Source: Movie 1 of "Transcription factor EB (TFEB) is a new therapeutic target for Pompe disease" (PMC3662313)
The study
Pompe disease is a muscle disease caused by lack of the lysosomal enzyme acid alpha-glucosidase (GAA), so that glycogen accumulates in enlarged lysosomes. The authors overexpress TFEB, a regulator of lysosome formation and autophagy, in cultured muscle cells and in GAA-/- mice, and examine lysosomes and autophagy.

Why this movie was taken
It shows the TFEB-treated condition in live fibres; a separate movie shows a fibre without added TFEB. Flexor digitorum brevis (foot) muscle of a GAA-/- mouse was electroporated with GFP-TFEB (green, shows where the TFEB protein is) and mCherry-LAMP1 (red, lysosomal membrane). Single live fibres were isolated 4-6 days later and filmed by confocal microscopy (40x oil objective). Single panel. The printed clock runs from 00:00 to 14:30, most likely hours:minutes (the unit is not stated), about 10 min per frame over 88 frames. No scale bar. The fibre may shift or change focus during filming.

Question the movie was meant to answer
How do the size, position and movement of lysosomes, and the location of TFEB, behave over time in a TFEB-transfected fibre?

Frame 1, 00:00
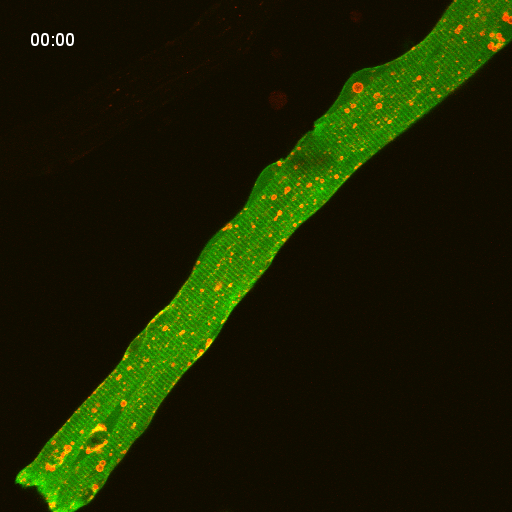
This is a single living muscle fibre, a long multinucleate cell packed with sarcomeres, that cannot make GAA. Lysosomes normally use GAA to break down glycogen delivered by autophagy. Without it, glycogen stays trapped, lysosomes swell, and in Pompe muscle autophagic debris can also build up.

In other cells, TFEB is held in the cytoplasm when mTORC1 phosphorylates it at the lysosome surface; once dephosphorylated, it enters nuclei and switches on lysosomal and autophagy genes. It can also promote lysosome docking at the plasma membrane and exocytosis. The movie asks how lysosomes behave with excess TFEB, and where TFEB itself resides.

After 4-6 days of expression, GFP-TFEB fills the cytoplasm in a regular cross-striated pattern, so the contractile lattice is intact. No nuclei stand out as TFEB-rich; the dim lens-shaped areas at the fibre edge may be nuclei with little TFEB, but there is no nuclear marker. mCherry-LAMP1 marks many small lysosomes scattered between the myofibrils, some along the fibre edge, and fewer swollen ones with resolvable rims. Clusters near the fibre end, including one around a dark oval, are probably perinuclear lysosomes or remaining autophagic debris. TFEB signal overlaps some LAMP1 structures, perhaps reflecting recruitment to lysosomes. One frame cannot show whether storage is already being cleared.

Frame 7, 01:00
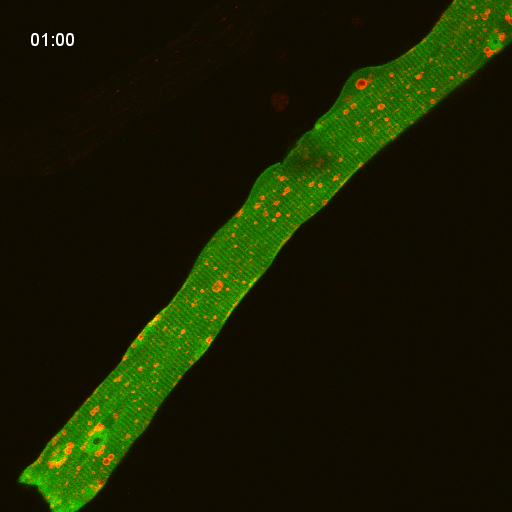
TFEB is starting to enter the nuclei. It rises inside several LAMP1-ringed areas near both ends of the field, and the dark oval fills until only a small dark core remains, probably the nucleolus of a large nucleus. The fibre outline and striations hold still and the surrounding cytoplasm dims, so refocusing is an unlikely main cause, although there is no nuclear marker. At the same time the small lysosomes lose TFEB: its excess over neighbouring cytoplasm falls from about 5% to 3%, while their LAMP1 contrast barely changes. In other cells TFEB shuttles between the lysosome surface and the nucleus (PMC11118179), so release from lysosomes would fit; fading lysosomal autofluorescence could look similar.

Many small LAMP1 vesicles between the myofibrils change neighbours from one frame to the next. Motors on microtubules probably carry them, though at 10-minute intervals most cannot be followed individually. The large lysosome mid-fibre keeps its place, probably hemmed in by myofibrils; its rim sharpens and its profile widens, which a small focus drift would explain as well as swelling or fusion. In the bulge at the fibre edge, large vesicles shift and pass in and out of the plane. No net loss of lysosomes is evident.

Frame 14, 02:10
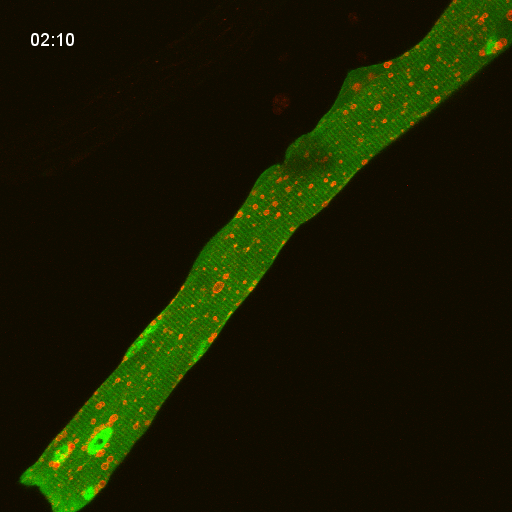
TFEB is moving into the nuclei, and this is the clearest change so far. Over 70 minutes GFP-TFEB brightens step by step in the oval near the fibre end, leaving a dark core that is probably a nucleolus, and in its neighbour. It also fills flattened bodies under both fibre edges and others near each end of the field. This shared, gradual rise at separate sites fits import far better than refocusing. The TFEB excess on small lysosomes keeps shrinking, to between 1 and 2% above nearby cytoplasm, as expected if lysosome-bound TFEB is being released too. Imported TFEB could now drive lysosomal and autophagy genes, though transcription is not visible here. The trigger is unknown: falling mTORC1 activity from nutrient depletion, or stress from isolation or imaging, would fit.

LAMP1 vesicles still crowd around these nuclei. In the upper bulge, large vesicles come and go within 10–20 minutes, at one point touching, but movement through the focal plane explains this without fusion or exocytosis. The large mid-fibre lysosome stays put, and clearance is not yet evident.

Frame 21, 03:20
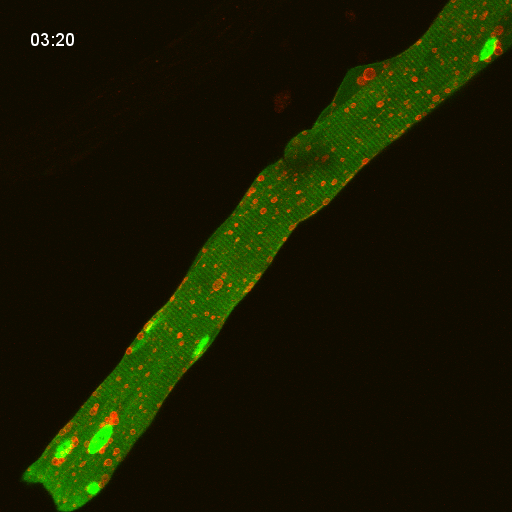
TFEB keeps accumulating in the nuclei while the surrounding cytoplasm dims, as expected if a cytoplasmic pool is being drawn into nuclei, though bleaching could add to the dimming. The nucleus near the far end of the fibre goes from a patchy glow to a solid, bright body, and the one under the lower edge becomes sharply defined. In the large oval nucleus the dark core, probably the nucleolus, shrinks to a small faint spot that is still detectable at 03:20; it may be leaving the focal plane as the nuclear signal around it nears saturation. Small lysosomes no longer show more TFEB than the cytoplasm next to them. The flattened nucleus under the opposite edge looks thinner and patchier, so a tilt in focus is likelier than TFEB export there.

Lysosomes around the oval nucleus rearrange: a chain along its side gives way to a cluster of larger vesicles at one pole by 03:10, probably through motor transport along perinuclear microtubules. Their crowding could precede fusion, but none is resolved. Large vesicles in the upper bulge vanish and reappear, the mid-fibre lysosome persists, and overall lysosome load has not clearly fallen.

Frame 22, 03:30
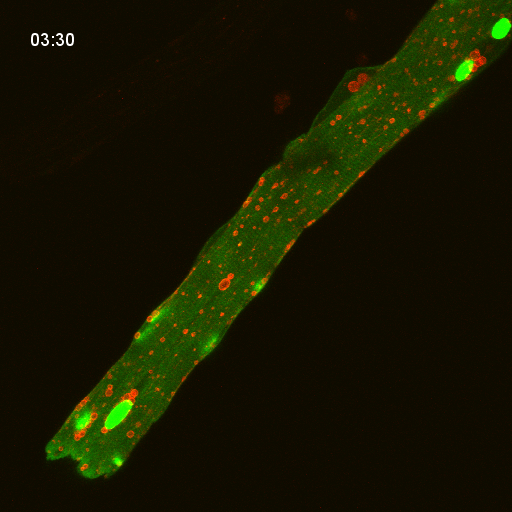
The fibre has shortened. Nuclei and lysosomes on either side of mid-fibre are drawn toward it, and the two large nuclei near opposite ends are about 11% closer together. The striations blur but, where still resolved, lie about a tenth closer together, so the sarcomeres themselves have shortened and the fibre has not merely shifted. Calcium-driven contraction, rigor from ATP loss, or recoil after detaching from the dish could each explain this; all would suggest a stressed fibre. Most lysosome displacement here is therefore passive, carried by the myofibrils.

TFEB remains strongly nuclear while the cytoplasm is dimmer, dropping by about a fifth in this one interval. That is too abrupt to be assigned to import alone, because the fibre's shape and the layer in focus changed with it. The bright nucleus at the far end was pulled into view already loaded with TFEB, while the fuzzier edge nuclei have probably left focus. The oval nucleus now looks uniformly bright, probably near saturation, without its faint dark core.

The large mid-fibre lysosome shows a clear LAMP1 rim and a TFEB-poor lumen. The small lysosome beside it was already close by, so fusion is not shown, nor is clearance.

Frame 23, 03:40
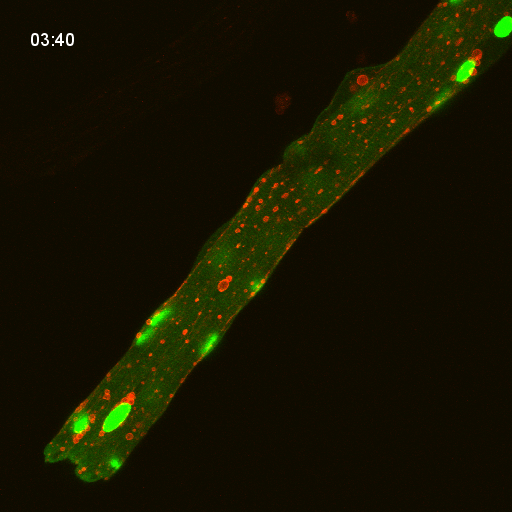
The fibre has stopped shortening and largely holds its new length: the two large nuclei near opposite ends separate by only about 1%. The contraction was therefore a brief event rather than a progressive collapse, though a hold like this does not separate rigor from sustained activation.

The cytoplasm loses another fifth of its TFEB signal along the whole fibre while the paired flattened nuclei under one edge and the nucleus under the other brighten, and hazy TFEB patches emerge elsewhere, probably nuclei just out of focus. The drop is far faster than the steady dimming of the first three hours and began with the contraction. A changed optical section through a shortened, probably thicker fibre is therefore the likelier main cause, with continued import possible beneath it.

LAMP1 now traces a thinner, more continuous line along the fibre surface, where separate vesicles stood out before. This could be LAMP1 delivered to the sarcolemma by lysosome exocytosis, but refocusing is equally plausible. The perinuclear clusters persist, and the mid-fibre lysosome still abuts its small neighbour without merging.

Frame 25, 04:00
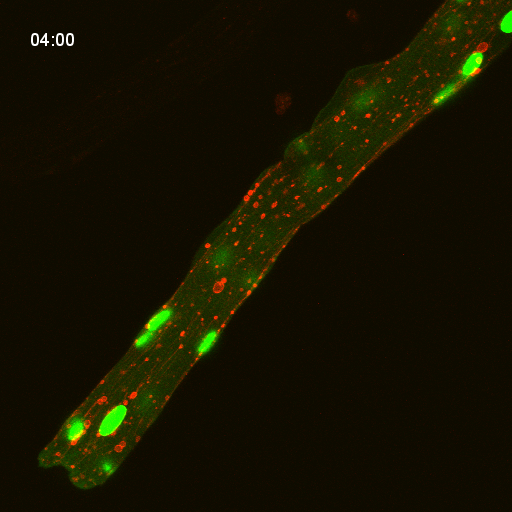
The fibre is relaxing. The two large nuclei near opposite ends move apart by roughly 1% by 03:50 and 3% by 04:00, so nearly three-tenths of the shortening is now recovered. Steady re-lengthening argues against irreversible rigor and fits falling calcium or elastic recoil.

TFEB brightens in the paired flattened nuclei and the one under the opposite edge, while the cytoplasm dims further but much more slowly. A neighbouring edge nucleus fades to a haze, so focus is still shifting. Further import is possible, but it cannot be separated from focus here, and the oval nucleus is too near saturation to report it.

Lysosomes packed at one pole of the oval nucleus disperse: the cluster splits by 03:50, and one group then lies farther along the fibre axis, beyond what stretch alone explains, suggesting motor transport. Fine LAMP1 threads now run lengthwise between myofibrils, perhaps lysosomal tubules drawn along microtubules, or simply a newly focused layer. The large mid-fibre lysosome and its small neighbour remain distinct; storage clearance is still not evident.

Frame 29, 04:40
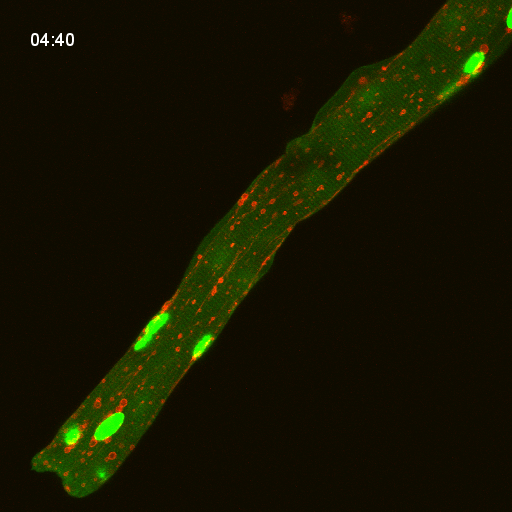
The large mid-fibre lysosome, in place since the start, loses its open profile. Its rounded LAMP1 rim narrows to an oval, then by 04:30 to a spindle drawn out along the fibre axis, and by 04:40 only two small bodies remain on a lengthwise LAMP1 thread. Microtubule-based pulling or tubulation could cause this, perhaps with loss of contents. A slide out of focus is a serious alternative, because striations sharpen and hazy deep TFEB patches fade together. No fusion with its neighbour or exocytosis is resolved, and other swollen lysosomes still gather at the poles of the oval nucleus.

The fibre keeps relaxing: the two large nuclei near opposite ends separate by roughly 2% more, recovering just over two-fifths of the shortening.

TFEB stays strongly nuclear, and the second of the paired edge nuclei sharpens at 04:40. The striated cytoplasm brightens again, by about a third, as the fibre relaxes, without nuclei emptying. Much of the cytoplasmic dimming around the contraction was therefore probably optical, and nothing indicates TFEB export.

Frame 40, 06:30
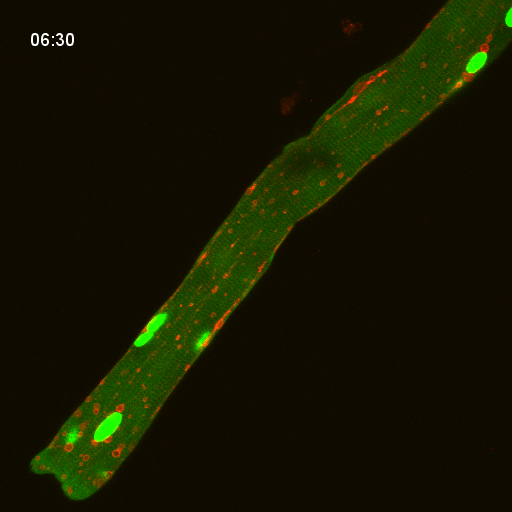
Lysosomes are becoming sparser between the myofibrils and more prominent along the fibre surface. Resolved LAMP1 bodies fall by about a quarter, mainly through small vesicles thinning out and dimming in the middle and far parts of the fibre, while a chain builds beside the nucleus at the lower edge from about 05:20, and an elongated LAMP1 strand lines the upper bulge by 06:00–06:30. Transport toward the sarcolemma would fit TFEB-promoted docking, but no exocytosis is seen. Bleaching alone would not spare the edge and perinuclear lysosomes; a changed focal plane could explain much of the difference.

A large lysosome in the upper bulge is distinct at 05:00–05:20, then dims but can be followed beside the strand to 06:30. It is therefore a separate body and has not turned into the strand. The mid-fibre lysosome does not regain its open profile, yet ringed, swollen lysosomes persist around the oval nucleus, so any clearance is partial.

TFEB stays strongly nuclear in the oval and paired nuclei. The lower-edge nucleus and the oval's neighbour turn hazy, probably by leaving focus rather than exporting TFEB. Relaxation has nearly stalled, adding only about 1% to the distance between the two large nuclei.

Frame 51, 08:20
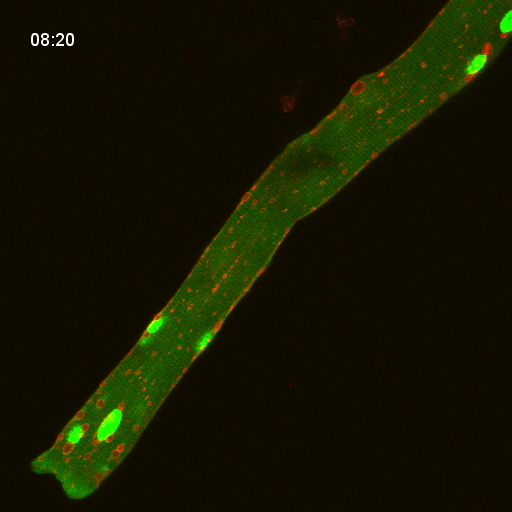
A very large lysosome stands out again in the upper bulge, showing that severe swelling persists hours after TFEB entered the nuclei. The LAMP1 strand there breaks up by about 07:10, and from 07:20 to 08:20 a rounded, TFEB-poor vesicle has a clear rim. The dim body that lay beside the strand at 06:30 can be followed into this vesicle through every frame, so it came into focus or rounded up and was not newly formed; a contribution from the strand is possible but unseen.

Ringed lysosomes around the oval nucleus and its neighbour look larger, and others now abut the upper paired nucleus. Perinuclear gathering or fusion could explain this, but so could a new focal plane. The strand near the lower-edge nucleus thins and small vesicles remain between myofibrils, so the surface build-up seen at 06:30 was not sustained. Lysosomes also change position less between frames than before the contraction, so trafficking has probably slowed, unless a quieter layer is now in view.

TFEB remains nuclear: the oval's neighbour brightens while the paired nuclei shrink and fade, a divergence that suggests focal tilt rather than coordinated export. Nuclear spacing barely changes, so relaxation has ended with part of the shortening retained.

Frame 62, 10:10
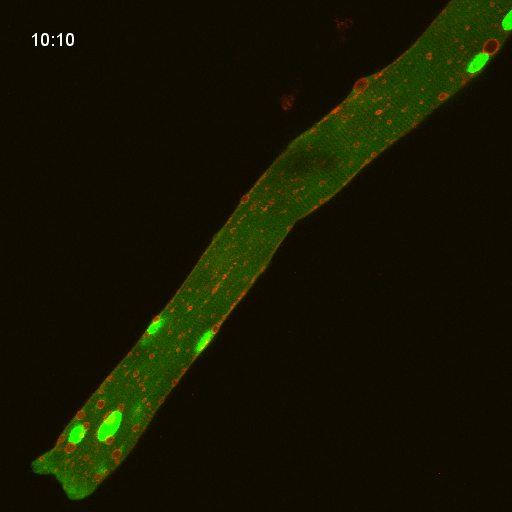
Lysosomes appear to be merging into larger compartments beside the nuclei. Near the fibre end, two adjoining LAMP1 vesicles beyond the oval nucleus, in contact since before 08:20, form one elongated profile by 09:00, a single oval by 09:10 and a rounded ring by 09:20. The ring persists and is wider than either partner. That order, size and stability make this the best candidate yet for homotypic fusion; one vesicle slipping behind the other would not widen the profile.

At the pole of the far-end nucleus, a LAMP1 cluster alternates with a small ring until 09:00, when a ring settles with a smaller vesicle beside it. Between 09:40 and 09:50 the ring enlarges and its TFEB-poor lumen opens as the smaller vesicle flattens against it; by 10:00 that vesicle is gone. A second fusion fits this, though refocusing could also open the profile. Such fusion would pool membrane and stored material without itself removing glycogen.

The swollen lysosome in the upper bulge stays against the fibre surface throughout, consistent with docking, but shows no collapse or release. TFEB remains nuclear, and the lower-edge nucleus sharpens and brightens, supporting focus as the cause of its earlier haze. Fibre length is steady, so contraction does not explain the mergers.

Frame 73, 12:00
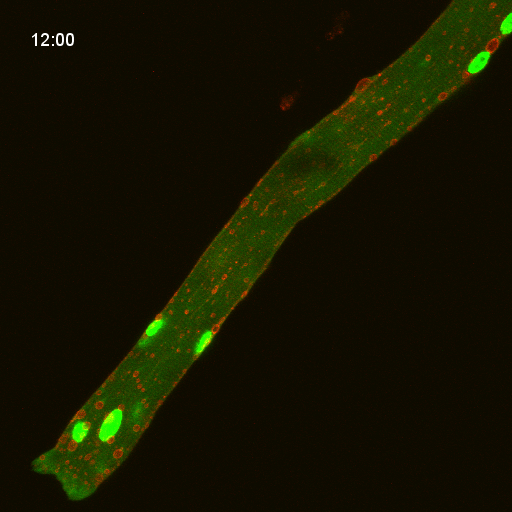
Lysosome movement has settled into a slow phase, but one swollen lysosome is shrinking. The large lysosome between the two far-end nuclei stays full-sized to about 10:50, then narrows steadily. By 12:00 it is about a fifth narrower than at 10:10, with roughly half the TFEB-poor lumen area, and less round, while its LAMP1 rim stays sharp. Such steady shrinkage with a sharp rim would fit loss of contents. The gap between its flanking nuclei also narrows and one nuclear profile grows, so compression or a changed optical section remains a strong alternative. No opening to the surface is resolved.

Elsewhere, swollen lysosomes hold their places against nuclei and the fibre surface, probably hemmed in by myofibrils or tethered, while small LAMP1 vesicles keep rearranging modestly. The single ring beyond the oval nucleus has now lasted since 09:20 without separating, which strengthens the case for fusion over temporary overlap. The swollen vesicle in the upper bulge fluctuates in clarity and ends flatter against the surface; contact persists, but release is not seen. Along the lower edge, some of the LAMP1 line resolves into discrete vesicles, arguing against a lasting surface shift.

TFEB stays strongly nuclear and fibre length is steady. Hours of nuclear TFEB have not removed the swollen lysosomes, although LAMP1 cannot report how much glycogen they contain.

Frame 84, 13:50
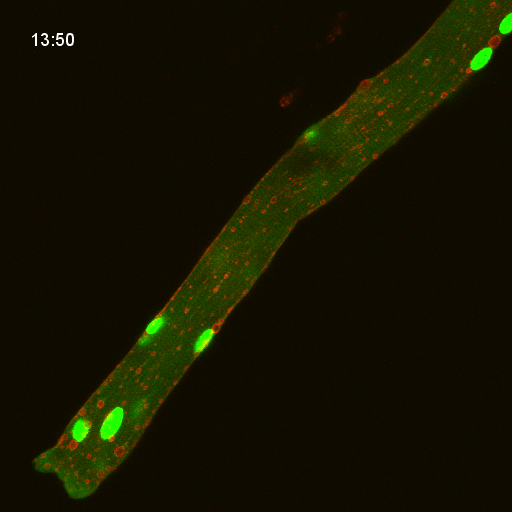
Nuclear TFEB and lysosomal swelling still coexist, although two of the largest lysosomes now look smaller. The lysosome wedged between the far-end nuclei goes on shrinking and little of its TFEB-poor lumen remains. The swollen lysosome in the upper bulge keeps a clear rim until about 13:10, then looks smaller and more filled with LAMP1 signal by 13:50. Collapse or partial release is possible for both. Against that, lysosomes on the opposite edge also present smaller profiles, and fine LAMP1 puncta appear in lengthwise rows between myofibrils. These combined changes favour a new optical section, perhaps grazing the vesicles' caps, at least for the late change in the bulge; the far-end lysosome had begun narrowing well before.

A TFEB patch at the fibre surface near the bend brightens at 12:40, fades by 13:00, then returns stronger at 13:30–13:50. It is probably a peripheral nucleus moving through the focal plane, since steady import would not rise and fall like this; the established nuclei stay strongly TFEB-positive throughout.

The ring beyond the oval nucleus persists, further supporting stable fusion, and fibre length is essentially unchanged.

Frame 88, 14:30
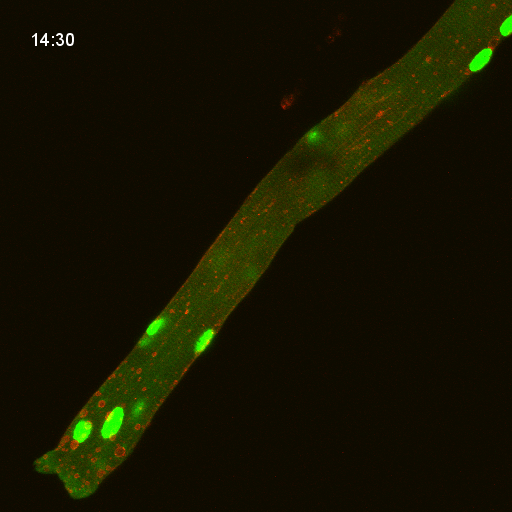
The lysosomal system ends the recording much as it has been for hours, with swollen lysosomes persisting beside TFEB-loaded nuclei. Until 14:20 most vesicles hold their places, including the ring against the lower-edge nucleus with a small companion on its outer side, where no merger is resolved. The large lysosome in the upper bulge, by contrast, fades over the last half hour.

By 14:30 the lower-edge ring is barely visible, the upper bulge has lost its large profile, and the LAMP1 line along the surface thins. Simultaneous exocytosis is unlikely: hazy TFEB patches strengthen, including a probable nucleus beside the oval one, and lengthwise LAMP1 threads appear between myofibrils, so a different layer is probably in focus. The threads I noted at 04:00 may likewise belong to such a layer, possibly lysosomes aligned along microtubules.

The ring beyond the oval nucleus survives, while the far-end lysosome stays much smaller than at its 10:00–10:50 peak. Over the recording, TFEB entered nuclei and stayed, while lysosomes moved, probably fused in places and then moved less; exocytosis and glycogen clearance were not demonstrated.

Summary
Muscle fibres lacking GAA cannot digest lysosomal glycogen, so their lysosomes swell. TFEB can promote lysosome formation, autophagy and exocytosis, but only nuclear TFEB drives the genes. At 00:00, GFP-TFEB was mainly cytoplasmic and striated, with a slight excess on small lysosomes. Within the first hour it began entering nuclei in several parts of the fibre; by 03:20 it was strongly nuclear and the lysosomal excess had gone. It stayed nuclear to 14:30. The cytoplasm dimmed, consistent with import, but bleaching probably contributed and the sharpest dip, around the contraction, partly recovered.

LAMP1 vesicles rearranged between myofibrils, probably on microtubules, while larger ones moved less and often lay beside nuclei. At 03:30 the fibre abruptly shortened by about 11%, with closer striations, then partly relaxed, staying roughly 6% shorter. Lysosome positions then changed less from frame to frame. Two vesicles near the oval nucleus probably fused between 09:00 and 09:20, and two more possibly at the far-end nucleus around 09:50. The far-end product later shrank. Swollen lysosomes remained near the fibre end.

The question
The movie answers partly. TFEB location is clear: mainly cytoplasmic at 00:00, strongly nuclear by 03:20, and nuclear to the end. Lysosomes clearly change position, but 10-minute intervals prevent reliable tracking of most, and the 03:30 contraction moves them passively. They lie between myofibrils, along the surface and around nuclei, with no proven lasting shift to the surface. Size changes in both directions in single lysosomes, but focus changes prevent calling the losses clearance, and no exocytosis is resolved. In the paper's fibre without added TFEB (Movie 2), lysosomes are mostly more elongated, lie lengthwise and hardly move over 10 hours. Reduced vesicle mobility is also reported in Pompe cells (PMC11118179). Greater mobility and rounder, smaller lysosomes with TFEB would fit, but this compares one fibre each, with different reporters. Glycogen is not labelled in either.

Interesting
1. TFEB entered separate nuclei over a similar period, days after expression began, as its excess on lysosomes vanished. In an autophagy-deficient GAA-/- fibre (Movie 8) nuclear TFEB also rises during filming, so autophagy is probably not required; in another TFEB fibre (Movie 3) nuclei are loaded at the start. Falling mTORC1 activity or rising calcineurin activity could release TFEB; isolation or imaging stress could too. I am confident of the accumulation, moderately of the lysosomal loss, not of the trigger. Test by refreshing nutrients, lowering laser dose, inhibiting calcineurin, and comparing phosphorylation-site mutants.

2. The fibre shortened in one 10-minute interval after TFEB had entered nuclei, then only partly relaxed. Calcium release, energy stress or lost attachment could explain this; nothing shows that TFEB caused it, or that it slowed the lysosomes. The shortening is well supported, its cause unknown. Test with calcium and ATP sensors, a myosin inhibitor, and GFP-only fibres.

3. The far-end lysosome opened to its largest at about 10:00–10:50, then lost roughly half its lumen area by 12:00 and kept shrinking, its rim long staying sharp. Emptying, compression between nuclei or a drifting optical section could each do this. I am confident the profile shrank, not that its volume did. Test with fast z-stacks, a lumenal glycogen or dextran label, and a surface LAMP1 assay.

